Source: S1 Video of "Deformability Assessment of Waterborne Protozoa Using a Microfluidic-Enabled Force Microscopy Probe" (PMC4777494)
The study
The authors use FluidFM, a force microscope whose hollow cantilever has an aperture at its tip, to hold single Cryptosporidium oocysts by suction, press them against glass and measure their height and deformability. They compare C. parvum with C. muris, and untreated with heat-treated or freeze-thawed C. parvum.

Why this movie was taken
Some force-distance curves contain kinks whose cause cannot be read from the curve alone, so the oocyst was watched by optical microscopy during a force measurement; a matching force curve was recorded. Single panel, greyscale transmitted-light view on an inverted microscope, no fluorescent marker. The dark vertical bar is the cantilever; oocysts are a few µm across. They are in PBS in a glass dish at room temperature (21°C). In this setup, suction is typically 300 to 500 mbar and the substrate approaches the cantilever at 600 nm/s. Species (probably C. parvum), treatment, suction used here, frame interval and scale are not stated for this movie.

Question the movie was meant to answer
What, if anything, can be seen happening to the oocyst at the cantilever while force is applied?

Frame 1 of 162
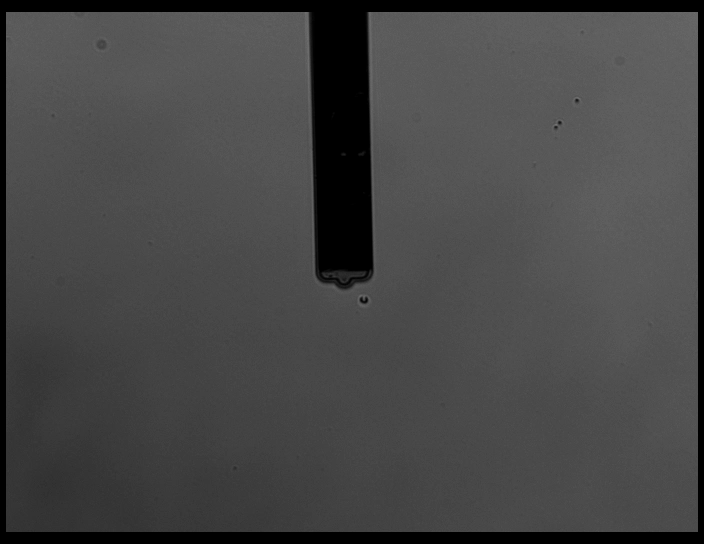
A Cryptosporidium oocyst is a dormant transmission stage: four sporozoites and a residual body packed tightly inside a thin, tough wall. Work on C. parvum describes that wall as layers of glycan, lipid and cysteine-rich proteins, probably linked by disulphides (PMC9508764), with a suture that opens during excystation (PMC12548878). The wall resists deformation from outside while the contents and internal pressure support it from within, so pressing on an oocyst tests both together. A sudden kink in the force curve could mean that the wall buckles or ruptures, that contents escape, or simply that the oocyst slips or turns on its suction seat.

At this point a single compact, rounded body, probably an oocyst, lies just beyond the free end of the cantilever, clear of the tip, so it appears to be unloaded. Its dark border is open on the side facing the cantilever. That gap is probably refraction or packed contents rather than an opened suture, but this contrast cannot show whether the wall is intact or the sporozoites alive, and no spilled material is visible. PBS at 21°C is not expected to trigger excystation, which is usually induced at 37°C, so any abrupt change later is more likely to be mechanical. The end of the tip transmits light and its rounded seat looks empty, so no other oocyst appears to be held there. Whether suction is on cannot be told.

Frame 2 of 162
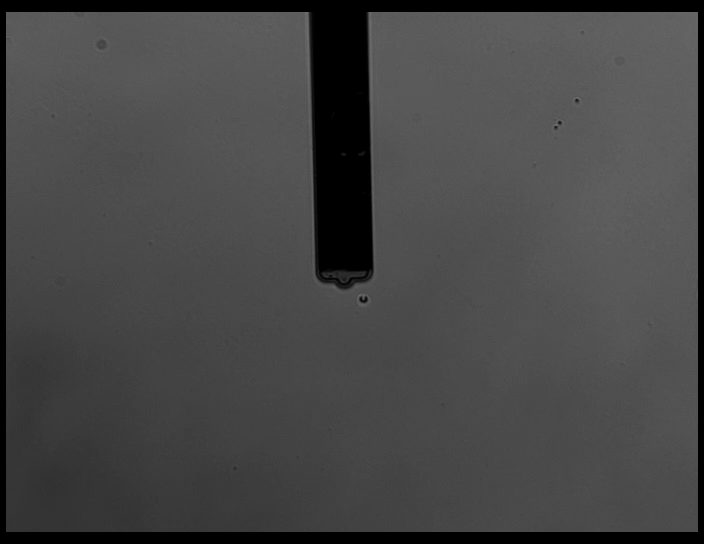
The oocyst stays compact and essentially unchanged, as expected of a dormant stage that is not yet being loaded. It shifts toward the cantilever tip by about a tenth of its own width, while the cantilever stays put. An oocyst has no means of propulsion, so the particle is probably being moved passively, by Brownian motion, stage drift or weak flow toward the aperture. One step this small cannot separate these, but continued movement toward the tip would favour flow.

The gap in its dark border still faces the cantilever, so it is a stable feature of this oocyst's image rather than momentary noise. No contents are seen leaving.

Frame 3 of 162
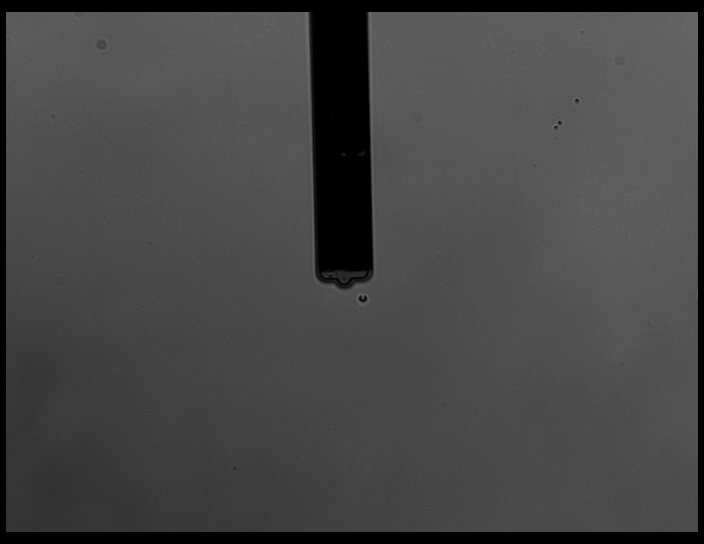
The oocyst is carried a second small step toward the cantilever tip, roughly a tenth of its own width and in about the same direction as before, and it still has clear fluid between it and the tip. Two successive steps the same way make slow, directed transport more likely than Brownian jitter, though two steps are not proof. The cantilever and the small, sharp particles farther away hold their positions, so drift of the whole stage is less likely if those particles rest on the dish. Weak inflow toward the aperture would fit, since flow should be strongest close to the tip, but suction cannot be confirmed, and a general current could also move a loose oocyst past particles that are stuck down.

The oocyst keeps its size and its border, including the gap facing the cantilever, and nothing leaves it. It therefore appears loose and unloaded, and its wall is not yet being tested.

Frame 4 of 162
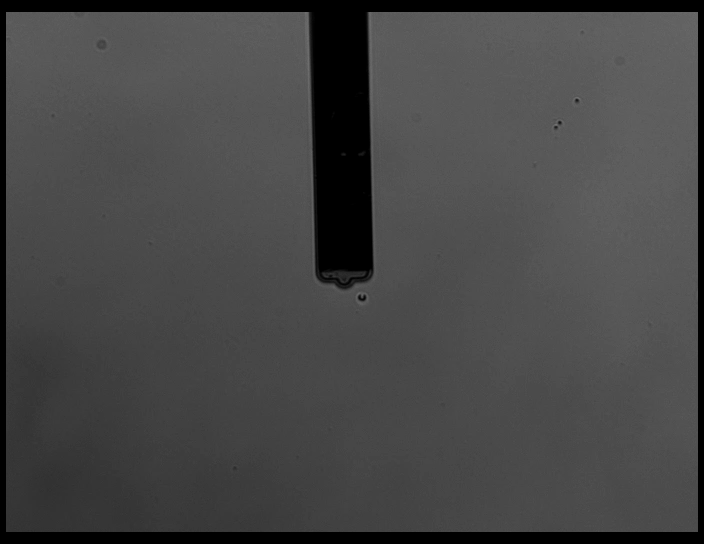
The oocyst is still being carried passively toward the cantilever tip, now for a third step, and each step has been longer than the one before: about 10%, 12% and then 16% of its own width. Random Brownian steps would not keep one heading or lengthen steadily, so directed transport is now the better reading. Inflow that strengthens near the aperture, or suction that is still rising, would make the oocyst speed up in this way. A uniform general current would not, although one that is itself quickening remains possible. The cantilever and distant particles again stay in place, so the oocyst is moving relative to both.

The gap in its dark border is unchanged and keeps facing the cantilever, so the oocyst is being carried without obvious tumbling. Fluid still separates oocyst from tip and no contents appear outside it, so there is no sign yet that the wall is under load.

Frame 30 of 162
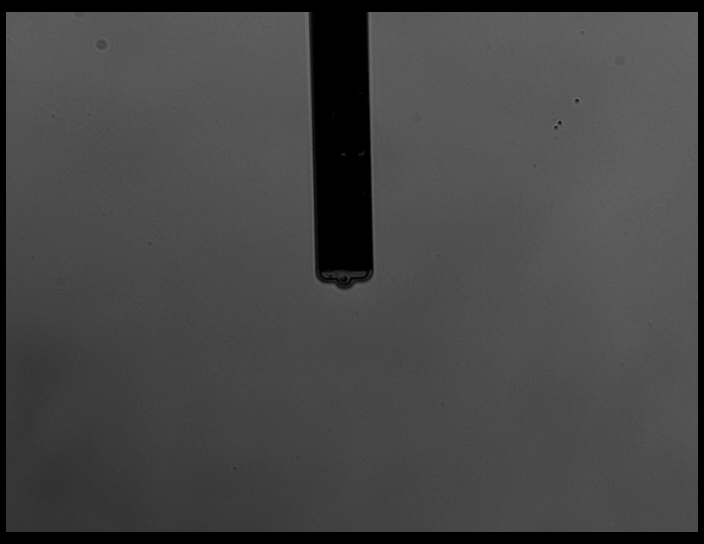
The oocyst is pulled in and captured at the cantilever's aperture within a few frames. Its steps keep lengthening, to about half its own width by frame 7. It meets the edge of the tip at frame 8, and by frame 9 it sits in the rounded seat at the tip's end, a last jump of more than one and a half widths. Such a rush toward one spot, followed by an abrupt stop there, is what suction into the aperture would produce, and a general current would not. Suction then probably presses the wall against the rim and holds it, though adhesion may help.

The body stays round and nothing spills from it, so the wall has apparently survived capture. The gap in its dark border is still present but now points obliquely to one side of the cantilever's axis, and it begins to turn in the last frames before seating. The oocyst therefore probably turned as it was drawn in, although the new height and light passing through the tip also alter its contrast. From frame 9 to here it does not move or turn further, and nothing yet shows it being pressed against glass.

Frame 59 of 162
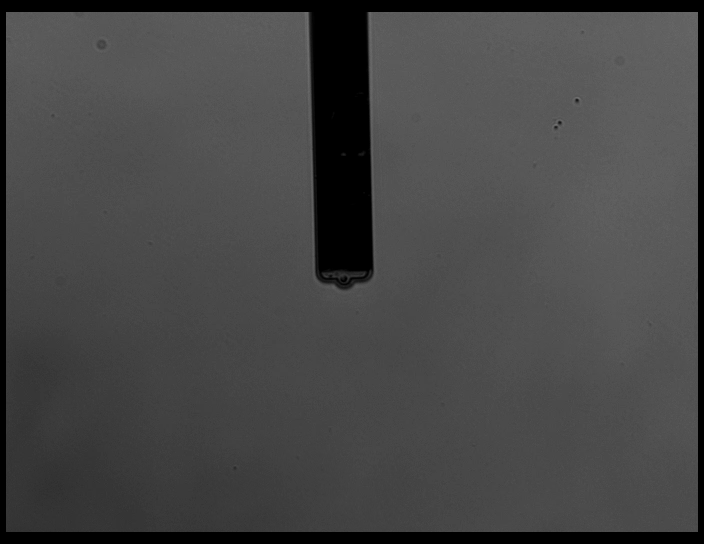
The captured oocyst stays seated at the tip with no change in position, outline or orientation, and nothing is seen escaping. The gap in its dark border keeps the same direction to within a few degrees, so the hold is firm: a loosely lodged particle would be expected to shift or turn. Suction and adhesion look alike here. An intact wall retaining its sporozoites would look like this, but leakage of small solutes would be invisible.

The cantilever itself has begun to move. From about frame 36 the fringes around its end and along its sides change slowly and steadily, while the distant particles, which probably rest on the glass, stay exactly as sharp. The whole beam is therefore changing height relative to them, probably because the approach toward the glass has started. The oocyst does not visibly respond yet. It is viewed roughly along the direction of pressing, so flattening would appear mainly as widening. At constant volume, a 10% loss of height would widen it by only about 5%, so slight compression could be missed.

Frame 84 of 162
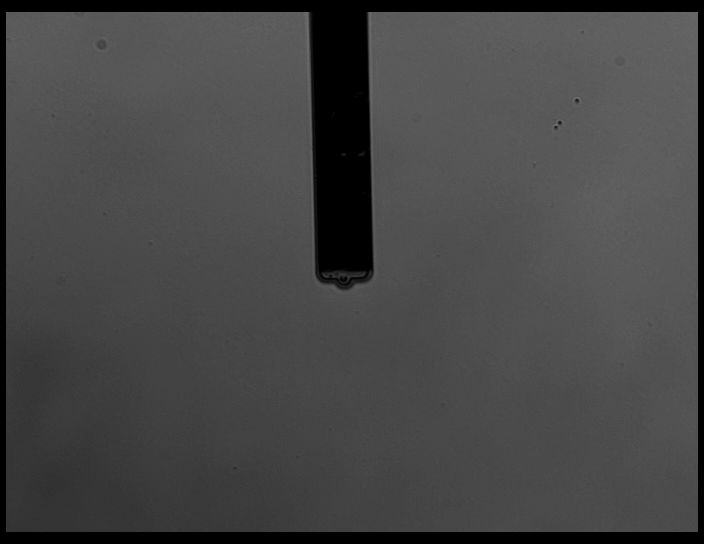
The oocyst has begun to turn on its seat. It held one orientation from capture until about frame 79. Then, over four or five frames, the gap in its dark border swings by about 25°, from oblique to nearly in line with the cantilever. The outline stays round, its size is unchanged within a few percent, and nothing leaves it, so this looks like a turn of the body rather than a burst or an emptying wall. A shift of the residual body and sporozoites inside a stationary wall could look similar.

The cantilever's fringes have kept changing in the same direction throughout, while the distant particles stay sharp, so its height is still changing, probably toward the glass. An abrupt turn after a long, steady approach would fit the oocyst touching the glass and being twisted or nudged by friction as the load rises. Contact itself is not visible, so this remains a guess. The turn begins while the oocyst is still held at the aperture, so its grip on the rim yields before its wall visibly does. There is no sign of excystation.

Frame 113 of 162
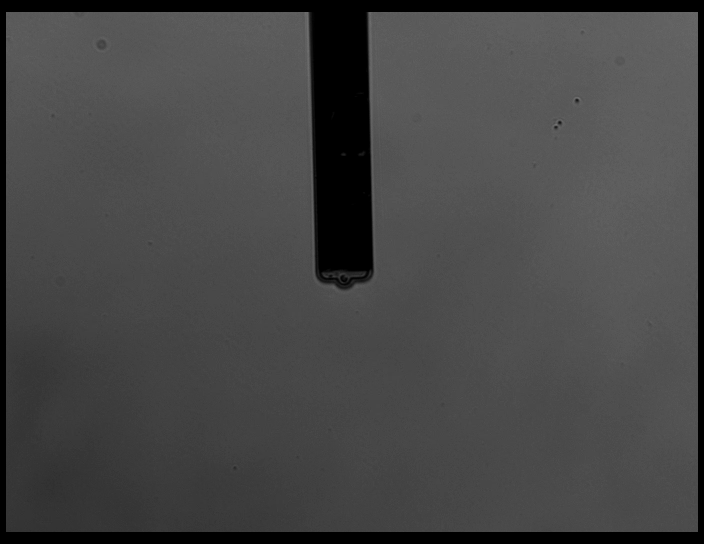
The oocyst completes its turn and settles in a new orientation. The gap in its dark border swings past the cantilever's axis to the opposite oblique side and stops at about frame 92 to 95, roughly 75° from where it began at frame 80. The outline remains round, with its radius unchanged to about 2% and its position shifted by only a few percent of its width. The oocyst therefore seems to have turned about an axis close to the direction of pressing, a motion that could keep the wall sealed against a round rim. The gap is also narrower and fainter than before, which could mean that the body tilted as well, or that its contents or wall shifted slightly.

The cantilever's height change reverses at about frame 94, just after the turn ends, and is now running back. The turn thus falls in the last part of the inward travel, when load would be highest, so slip and rotation at the rim under friction from the glass is the likeliest cause. No burst, crumpling or expelled material is seen. A turn of this kind could put a kink in a force curve without any failure of the wall.

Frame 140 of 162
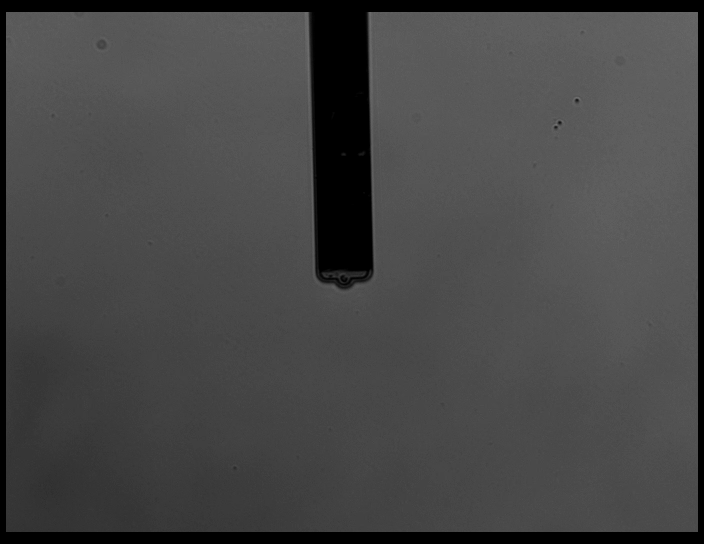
The oocyst keeps its new orientation while the cantilever returns. The fringes around the tip are back to their starting appearance by about frame 129, so the cantilever has probably completed one approach and withdrawal. The oocyst has not turned back: the gap in its border still points to the new side. Tip height or focus therefore cannot explain the difference, because the tip looks as it did before the cycle while the oocyst does not. An elastic compression should also have relaxed as the load came off. What lasts is most simply a new orientation on the seat, though a small permanent rearrangement of contents or wall could contribute.

The oocyst also leaves with the cantilever rather than staying behind, so if it did touch the glass, suction at the rim held it more strongly than the glass did. It stays round and close to its original size, with nothing seen leaving it. This fits a wall that bore the cycle without gross rupture or collapse.

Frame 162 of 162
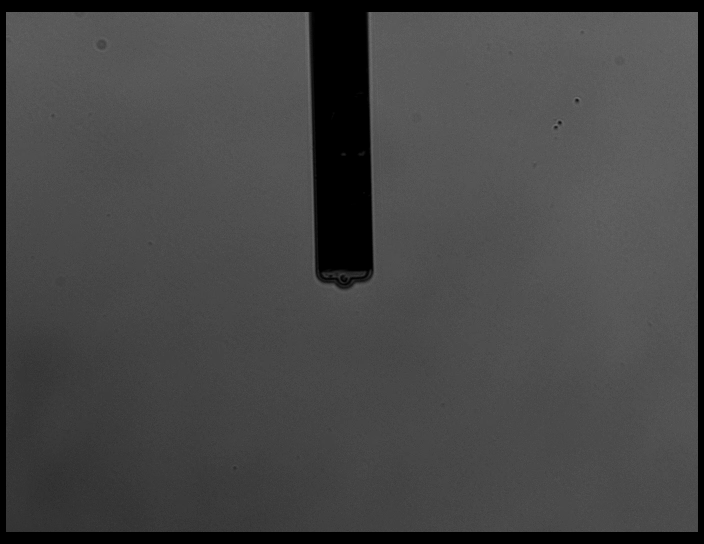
The oocyst ends the movie still held at the aperture and still in its turned orientation, with no further change in outline or size and nothing seen leaving it. The cantilever shows no second approach, so the oocyst is probably now unloaded and simply held.

The persistence of the turn after withdrawal means the oocyst did not spring back, as expected if it slipped to a new resting position on the rim rather than twisting elastically. A wall torn open or emptied by pressing would be expected to leave a crumpled or paler body, so a large, permanent failure is unlikely. A kink in the matching force curve could come from the turn itself, but brief buckling or a small leak at the same moment cannot be excluded without the force record. Survival of the sporozoites cannot be judged.

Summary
A Cryptosporidium oocyst is a dormant stage whose tough wall, supported by four sporozoites and a residual body, resists squeezing. At frame 1, a probable oocyst lies free beside the cantilever tip, whose seat looks empty. It is carried toward the tip with ever longer steps, meets its edge at frame 8 and is seated by frame 9, most likely by suction into the aperture. It then holds one orientation for about 70 frames.

From about frame 36 the cantilever changes height steadily relative to particles that probably rest on the glass. The change reverses at about frame 94 and is undone by about frame 129, probably one approach and withdrawal. Between frames 80 and 92, late in the inward travel, the oocyst turns on its seat: the gap in its dark border swings by roughly 75° as seen along the pressing direction. It does not turn back. It stays round, within about 2% of its original radius, and nothing is seen escaping up to frame 162. Clock times are unavailable because the frame interval is not stated.

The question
Largely answered. The visible response during the probable force cycle is a turn of the oocyst on the aperture (frames 80 to 92), not a burst, collapse, loss of contents or escape from the seat. Tip height or focus cannot explain it, because the tip returns to its starting appearance and the oocyst does not. A rearrangement of contents or a small lasting change in the wall remains possible instead of, or along with, the turn.

Contact with the glass is not seen directly, only suggested by the timing. Without synchronised force data the turn is a strong candidate for a kink, but is not shown to cause one. Slight flattening or a small leak would be invisible.

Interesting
1. The oocyst turns late in the inward travel and stays turned. Probably friction with the glass overcomes grip at the rim, so a kink could report slip at the seat rather than the strength of the wall. I am confident of the lasting change, fairly confident that it is a turn and less so of its cause. Synchronised force and video of oocysts carrying a surface mark, at several suction levels, would test it: stronger suction should delay or prevent the turn.

2. The oocyst speeds up before capture more steeply than a steady sink predicts. Its steps grow about fivefold while its distance from the seat falls by less than a third; the inverse-square law for a steady point sink in open fluid would give about twofold. Flow confined by nearby glass, or suction still rising, could explain this. Confidence in the acceleration is high, in the cause moderate. Tracking beads at known suction and height would separate these.

3. The oocyst keeps its outline through the probable loading cycle and leaves with the cantilever. This fits a stiff, elastic wall; nanoindentation elsewhere gives C. parvum oocysts a modulus of about 1.2 MPa, unchanged without the wall protein COWP8 (PMC12548878). Confidence is low, because flattening lies along the viewing direction and the peak force is unknown. Side-view imaging during pressing, comparing intact with emptied oocysts, would test wall against contents.

